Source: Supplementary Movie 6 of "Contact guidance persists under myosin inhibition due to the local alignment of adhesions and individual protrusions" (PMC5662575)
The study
The authors film cultured cells on electrospun polymer fibers and in 3D collagen gels, with or without drugs that inhibit non-muscle myosin II, to study how the arrangement of fibers relates to where cells extend protrusions and how they polarize.

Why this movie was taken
It is the control (no myosin inhibitor) for the 3D collagen experiments, filmed as early as possible after seeding. It shows one HT-1080 human fibrosarcoma cell in a 1.2 mg/ml rat-tail collagen I gel, which polymerizes with randomly oriented fibers. Magenta is the membrane dye DiI (the cell); green is confocal reflectance (collagen fibers). Single panel; each frame is a maximum projection of a confocal z-stack. The methods state one stack every 3 min for 30–40 min; the file has 11 frames. No clock or scale bar is visible in the frames seen; the stated pixel size is 0.08–0.10 µm, so the field is roughly 41–51 µm wide.

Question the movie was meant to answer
In the first minutes after seeding, how do the cell's protrusions and the surrounding collagen fibers behave over time, and is there any relation between them?

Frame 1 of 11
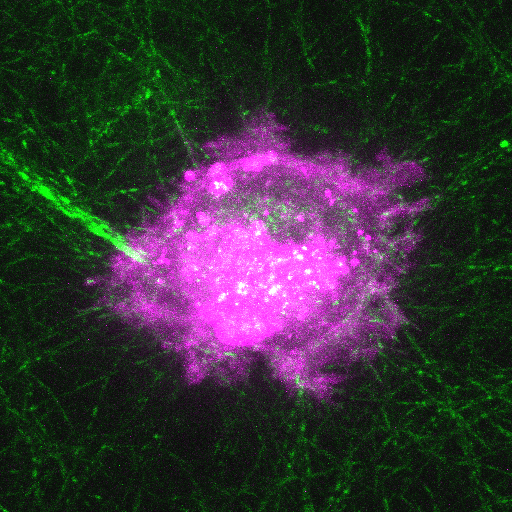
An HT-1080 fibrosarcoma cell is beginning to spread inside a collagen I network, its only scaffold for adhesion. In such cells, actin polymerization pushes the membrane outward, integrins couple it to collagen, and myosin II contraction of the actin network pulls on those attachments. Fibers can therefore guide protrusions, while traction can draw in and align initially random fibers. With myosin uninhibited, this control can show which changes first, the protrusions or the fibers.

The cell is already active but not clearly polarized. Its DiI-rich body is still compact, roughly 15 µm across, while thin, ragged protrusions extend around most of its perimeter with no single dominant front. The bright spots in the body are probably dye-loaded endocytic vesicles and reflective organelles rather than collagen.

Far from the cell, fibers run in many directions, but several near its edge point toward it, including those below and to the lower right. The most striking is a thick bundle that ends over the cell's left margin. Early traction may already have gathered these fibers, but the bundle could also have formed during gel polymerization; one frame cannot decide. Because this is a projection, overlap does not prove contact, and reflectance misses steeply tilted fibers, so sparse regions need not be empty.

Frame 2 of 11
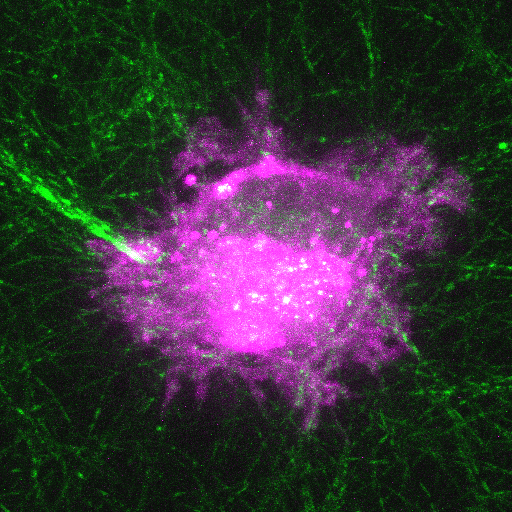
The cell is spreading quickly in several directions and is already drawing the collagen in slightly, although protrusion far outpaces fiber movement. Over roughly three minutes, a broad, ruffled lobe advances about 4 µm on the upper right, a smaller lobe appears at the upper left, and narrower processes lengthen above and below. Actin polymerization is probably driving both forms, with branched networks in the lobes and bundled filaments in the spikes.

Some growth appears fiber-guided: the upper process extends along a faint fiber that was already there, and one lower spike projects toward a fiber seen below the cell in the first frame. These fibers preceded the extensions, which favors guidance, although projection cannot confirm contact and other spikes have no obvious partner. The DiI-rich band at the upper margin now peaks at the base of the upper process, as if membrane and cytoplasm were being drawn into it.

The collagen converges on the cell: fibers above move down and fibers below move up by about 0.3–0.4 µm, while those at the right move left by a similar amount. Opposite directions rule out simple drift, so early traction is likely. The thick left bundle moves only about 0.2 µm inward.

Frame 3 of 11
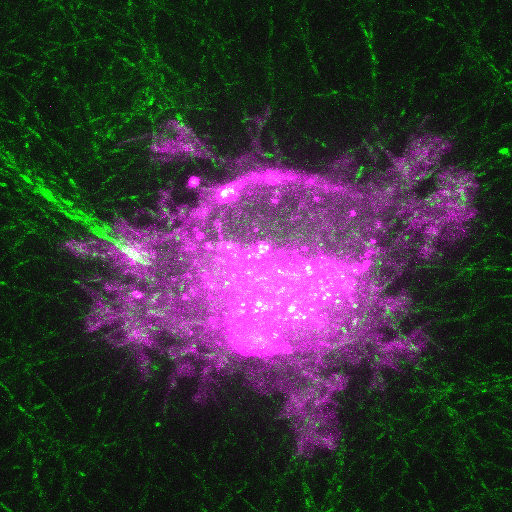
The cell is now reshuffling its protrusions: it withdraws some and broadens others, rather than simply spreading. The upper process loses about half its length although its fiber remains, and the DiI-rich band at its base flattens. A pre-existing fiber may therefore guide a protrusion without being enough to sustain it; perhaps adhesions there failed to mature, or actin assembly slowed.

Below the cell, a narrow spike has become a ragged lobe reaching about 2 µm farther, toward fibers already present, while spikes on its left shorten. Branched actin assembly probably drives this broadening. Another lobe spreads outward at the upper left into fiber-rich gel, and a process lengthens beside the thick bundle.

The collagen keeps converging on the cell: fibers above shift down by about 0.2 µm and fibers below shift up by about 0.3 µm, while the bundle slides inward by just under 0.2 µm. These steps are small, but their opposing directions cannot come from drift, so the cell is probably pulling on many sides at once. It still has no single front.

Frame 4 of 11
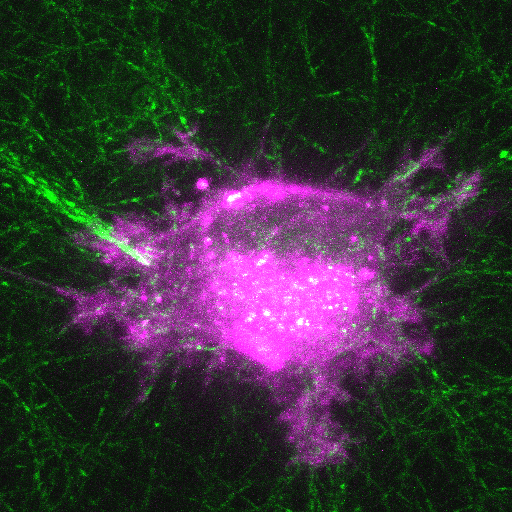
The cell is concentrating its spreading into fewer, narrower extensions. The broad upper-right lobe splits into two prongs as membrane between them withdraws. Collagen streaks now run along both prongs, suggesting that adhesions preserve protrusion on fibers while unsupported membrane retracts. Those streaks were indistinct before, so the cell may instead have bundled or rotated the collagen, perhaps through myosin-driven pulling.

On the left, a lobe tapers into a new hair-thin process about 5 µm long, while a narrow spike at the lower left follows a fiber outward. The lower lobe advances by less than 1 µm and widens at its tip.

The DiI-rich body shifts about 1 µm down and right and becomes pointed below. The whole field drifts only about 0.2 µm, so most of this is real movement. Collagen continues to close in: fibers above and to the left move about 0.3 µm toward the cell, and the thick bundle slides inward by about as much, which supports early traction. The protrusions are more fiber-aligned, but still point in several directions.

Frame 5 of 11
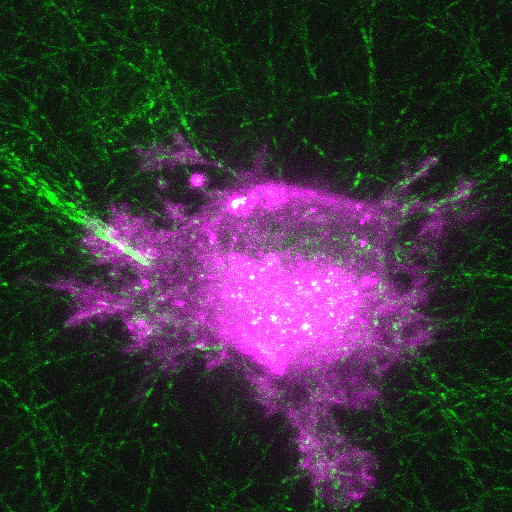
The cell is starting to favour one protrusion: the lower lobe surges ahead while most of the others stall or withdraw. Its tip advances about 3 to 4 µm, against less than 1 µm in the previous interval, and fans out over fibers that lay just beyond it. Because those fibers were there first, guidance fits better than pulling, although the fan is broader than any one fiber and its front is probably driven by branched actin. The stalk narrows on its left side behind the tip, while new membrane spreads beside its base.

At the upper right, membrane withdraws until two slim, slightly shortened prongs remain along the collagen streaks. Adhesion may hold membrane on the fibers longest, but fiber contact does not ensure extension. The hair-thin left process shortens by about 2 µm and the lower-left spike fades, perhaps because protrusions compete for actin and membrane.

The pointed body inches toward the lobe's base, an early hint of polarity. Collagen still converges on the cell, but at about half the earlier rate, and the thick bundle creeps inward by only 0.1–0.2 µm. The surge therefore comes as overall fiber movement slows.

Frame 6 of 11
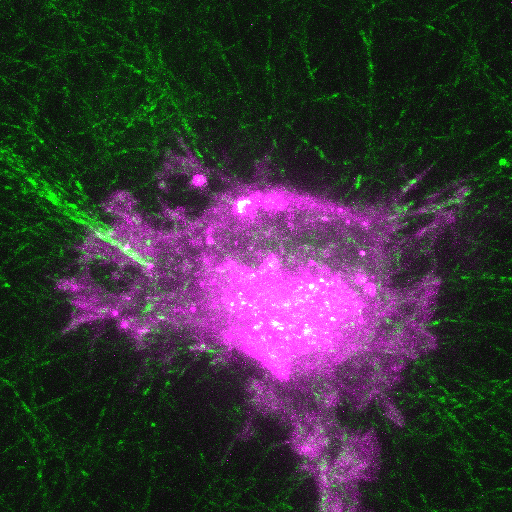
The cell keeps investing in the lower protrusion while it probes new directions, so polarity is strengthening but not settled. The lobe's broad tip reorganizes into a narrower strand that passes beyond the field, with a faint collagen streak along it, plus a rounded side lobe. The strand may have narrowed as adhesions along that fiber held while membrane beside it withdrew, but its full advance is hidden.

New actin-driven spikes, about 2 µm long, grow on either side of the lobe's base, and the right margin pushes out by about 1 µm. On the left, the hair-thin process is gone and the upper-left lobe shrinks, although a small rounded lobe grows beside the thick bundle.

The DiI-rich body and its upper margin move about 0.5 µm toward the lobe, more than the roughly 0.1 µm of shared drift, perhaps pulled by myosin contraction. Collagen streaks along the upper-right prongs look clearer, which could reflect local bundling or refocusing. Fibers around the cell, the thick bundle included, still creep inward by only 0.1–0.2 µm.

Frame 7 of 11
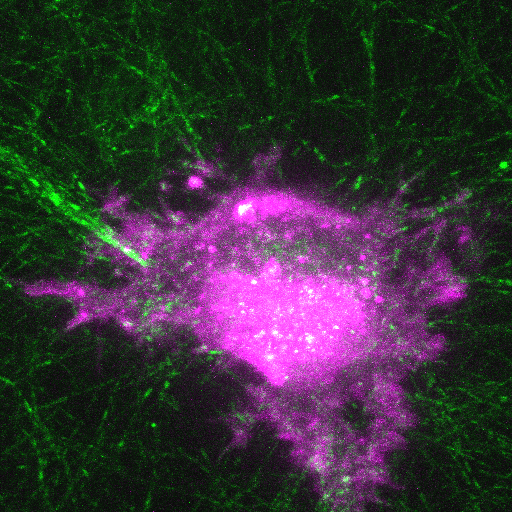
The cell spreads again on several sides, so the lower protrusion has not suppressed its rivals and polarity remains unsettled. On the left, the margin re-extends about 3 µm as a thicker, blunt-ended process with no clear fiber along it. On the right, a DiI-rich lobe advances about 2 to 3 µm toward a fiber already lying beyond it, which fits guidance better than fiber recruitment.

The lower protrusion widens at its base: the spike on its right is replaced by a ragged sheet that joins the side lobe and leaves a small gap. Branched actin has probably filled in between narrower extensions, turning exploratory spikes into broader membrane. The short upper process also regrows.

The upper-right prongs thin and their collagen streaks dim, so the earlier clearing there was more likely refocusing than lasting bundling. The thick bundle and the fibers to the left and right still creep toward the cell, by 0.3 µm at most; protrusions turn over far faster than the collagen moves.

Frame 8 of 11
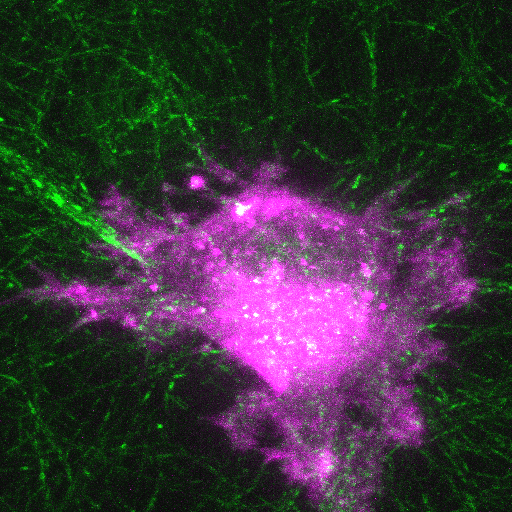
The cell keeps swapping spikes for sheets, and back again, while its body creeps toward the lower protrusion and its pull on the collagen becomes local. The spike left of that protrusion's base becomes a rounded lobe, probably through branched actin. On the far left, the blunt process instead splits into fine spikes, one reaching the field's edge about 2 µm farther out, which suggests bundled filaments probing the gel.

The right lobe gains about 1 µm and now meets the end of the fiber that already lay ahead of it, supporting guidance. At the upper left, a short process lines up with an existing fiber. Below, the side lobe rounds up while membrane between it and the strand withdraws, and new membrane spreads on the strand's other side.

The pointed end of the DiI-rich body moves just over 0.5 µm downward, so the slow polarity trend persists. Small fiber features just left of the lower protrusion move about 0.4–0.6 µm toward it, while fibers farther left move about 0.2 µm. This gradient is more than drift and points to traction near that protrusion. The thick bundle slides inward by about 0.25 µm.

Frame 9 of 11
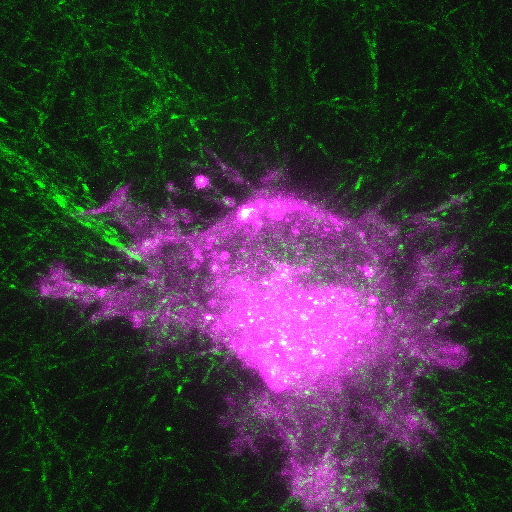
The cell redistributes protrusion again, and its local pull on the collagen grows stronger. Low on its right side, it extends a smooth, blunt lobe by about 2 µm with no clear fiber along it. This could be actin-driven spreading or a pressure-driven bleb; myosin contraction would favour the latter. Just above, the lobe that had met a fiber withdraws about 1 µm while the fiber remains, so contact again fails to secure a protrusion. The far-left spikes collapse into a blunt end, while the upper-left lobe sharpens into a point reaching the thick bundle's flank.

Small fiber features left of the lower protrusion shift roughly 0.5–0.8 µm toward it, continuing the previous trend, while fibers farther left move about 0.2–0.3 µm and features at the upper right hardly move. Uniform drift is therefore excluded, and actomyosin traction is probable. The cell body moves about 0.5 µm rightward and its upper margin descends, so moving attachments may drag these fibers along. The thick bundle's bright features slide inward by about 0.2 µm although its visible end does not advance, because that end is dimming. The body's lower point stalls.

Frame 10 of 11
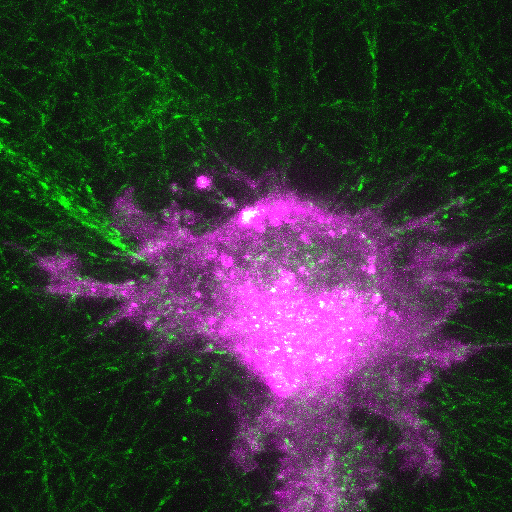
The cell now shows its strongest local pull on collagen so far, even as it keeps remodelling its edge. Two small fiber features between the left side and the lower protrusion move about 1 to 1.5 µm toward that protrusion, while fibers farther left move much less. That falloff with distance fits local traction, probably driven by myosin, rather than drift. The thick bundle slides inward by about 0.3–0.4 µm, one of its larger steps.

The blunt lower-right lobe becomes pointed and sends out a hair-thin process about 4 µm long with reflectance along it. This makes my bleb suggestion less likely and an actin-driven, possibly fiber-guided protrusion more likely. Above it, the lobe breaks into spikes; on the left, the blunt end forks and grows a fine process, while the pointed contact at the bundle's flank retracts.

Both lobes flanking the lower strand advance about 2 µm, and the body's tip follows by about 0.5 µm. Polarity downward strengthens, though side protrusions persist.

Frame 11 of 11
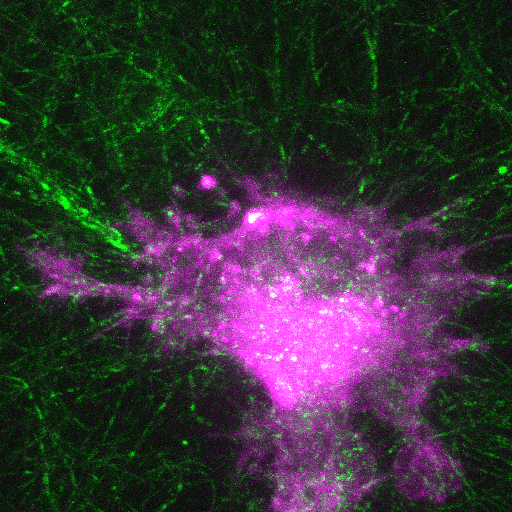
The cell's body is catching up with its lower protrusion, so it ends the movie with a favoured direction but not yet a single front. The tip of the DiI-rich body advances about 1 µm, its fastest recent step, while the upper margin drops slightly, as expected if myosin contraction moves the body forward. The lower-right lobe gains about 2 µm and broadens up to a fiber already beside it, probably by branched actin growth. The lobe left of the strand fades.

Elsewhere turnover continues. The hair-thin lower-right process mostly withdraws, while a spike above it lengthens onto an existing fiber. On the left, the forked end fans out and its stalk narrows.

Collagen beside the lower protrusion shifts less than 0.5 µm, now mostly in the direction the body is travelling, and does not recoil; the strong pull of the previous interval has eased. The thick bundle moves only about 0.1 µm. Across the movie, protrusions often follow existing fibers while the surrounding gel is drawn in by small steps from the first interval onward. Large-scale alignment does not appear, and contact neither guarantees persistence nor proves guidance.

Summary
An HT-1080 cell spreads by actin-driven protrusion, holds onto collagen presumably through integrins, and pulls, probably with myosin II. The movie shows the membrane and fibers; these molecular roles come from other work. At 0 min the body is compact with ragged protrusions all around. By about 9 min (frame 4) the upper-right lobe has become fiber-aligned prongs and a lower lobe has grown. That lobe surges at about 12 min and passes beyond the field by 15 min (frame 6), while side protrusions keep forming and withdrawing. The DiI-rich body moves about 5 µm down and 4 µm to the right by 30 min (frame 11), of which roughly 1 µm may be shared drift, and its lower end becomes pointed. The collagen moves throughout. In the first 9 min it converges on the cell from all sides by about 0.2 µm per interval, roughly 1% strain, then at about half that rate or less. From about 18 min the pull becomes local: fibers just left of the lower protrusion travel about 3 µm toward it and along it by 30 min, while far-left fibers move about 1 µm. The cell ends with a favored direction but several active edges.

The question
Partly answered. Protrusions turn over within one or two 3-min intervals, and several extend along or toward fibers already present (frames 2, 5, 7 and 8), which supports guidance. Contact does not ensure persistence: the upper process shortened on its fiber in frame 3, and a right lobe withdrew in frame 9. Some extensions had no visible fiber. Fiber movement is detectable from the first interval, so the movie does not show protrusion preceding remodelling: both run together. Early convergence surrounds the cell; concentrated movement beside the favored protrusion follows the surge. The displaced fibers do not visibly recoil by frame 11, and large-scale alignment never appears. In the paper's blebbistatin movie the gel also converges, at first at roughly half this rate or less. This suggests myosin contributes but may not account for all the movement. One cell per condition, seen in projection with some fibers undetected, cannot prove cause. Other work with HT-1080 cells in collagen supports a two-way loop in which a cell's fiber remodelling reinforces its own migration (PMC8956187).

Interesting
1. The thick left bundle is drawn in. Its bright features move about 2 µm toward the cell over the movie, much like neighboring left fibers, so the pull is not specific to it. Its visible end looks stationary, then recedes late, because the bundle dims by about a third along its length while other fibers do not. It may tilt out of reflectance detection or be degraded. Confidence is high for movement, low for cause. Labelled collagen, 3D tracking, and myosin or protease inhibition would test this.

2. A DiI-poor oval, probably the nucleus, lies behind the vesicle-rich cytoplasm from frame 1, on the side away from the later dominant protrusion. Internal polarity may precede outward polarity. Confidence is low to moderate. Nuclear, centrosome and Golgi markers in many cells would show whether this axis predicts direction.

3. A round DiI-bright body is left outside the upper-left margin as the cell withdraws, with beaded membrane toward the cell in frame 9. It shifts less than 2 µm, mostly sideways as the nearby collagen does, so it may be anchored to the matrix. It could be a tethered remnant or a migrasome, a swelling on a retraction fiber (PMC9950420). Confidence in its identity is low. Tetraspanin-4 labelling and longer, faster imaging would help.

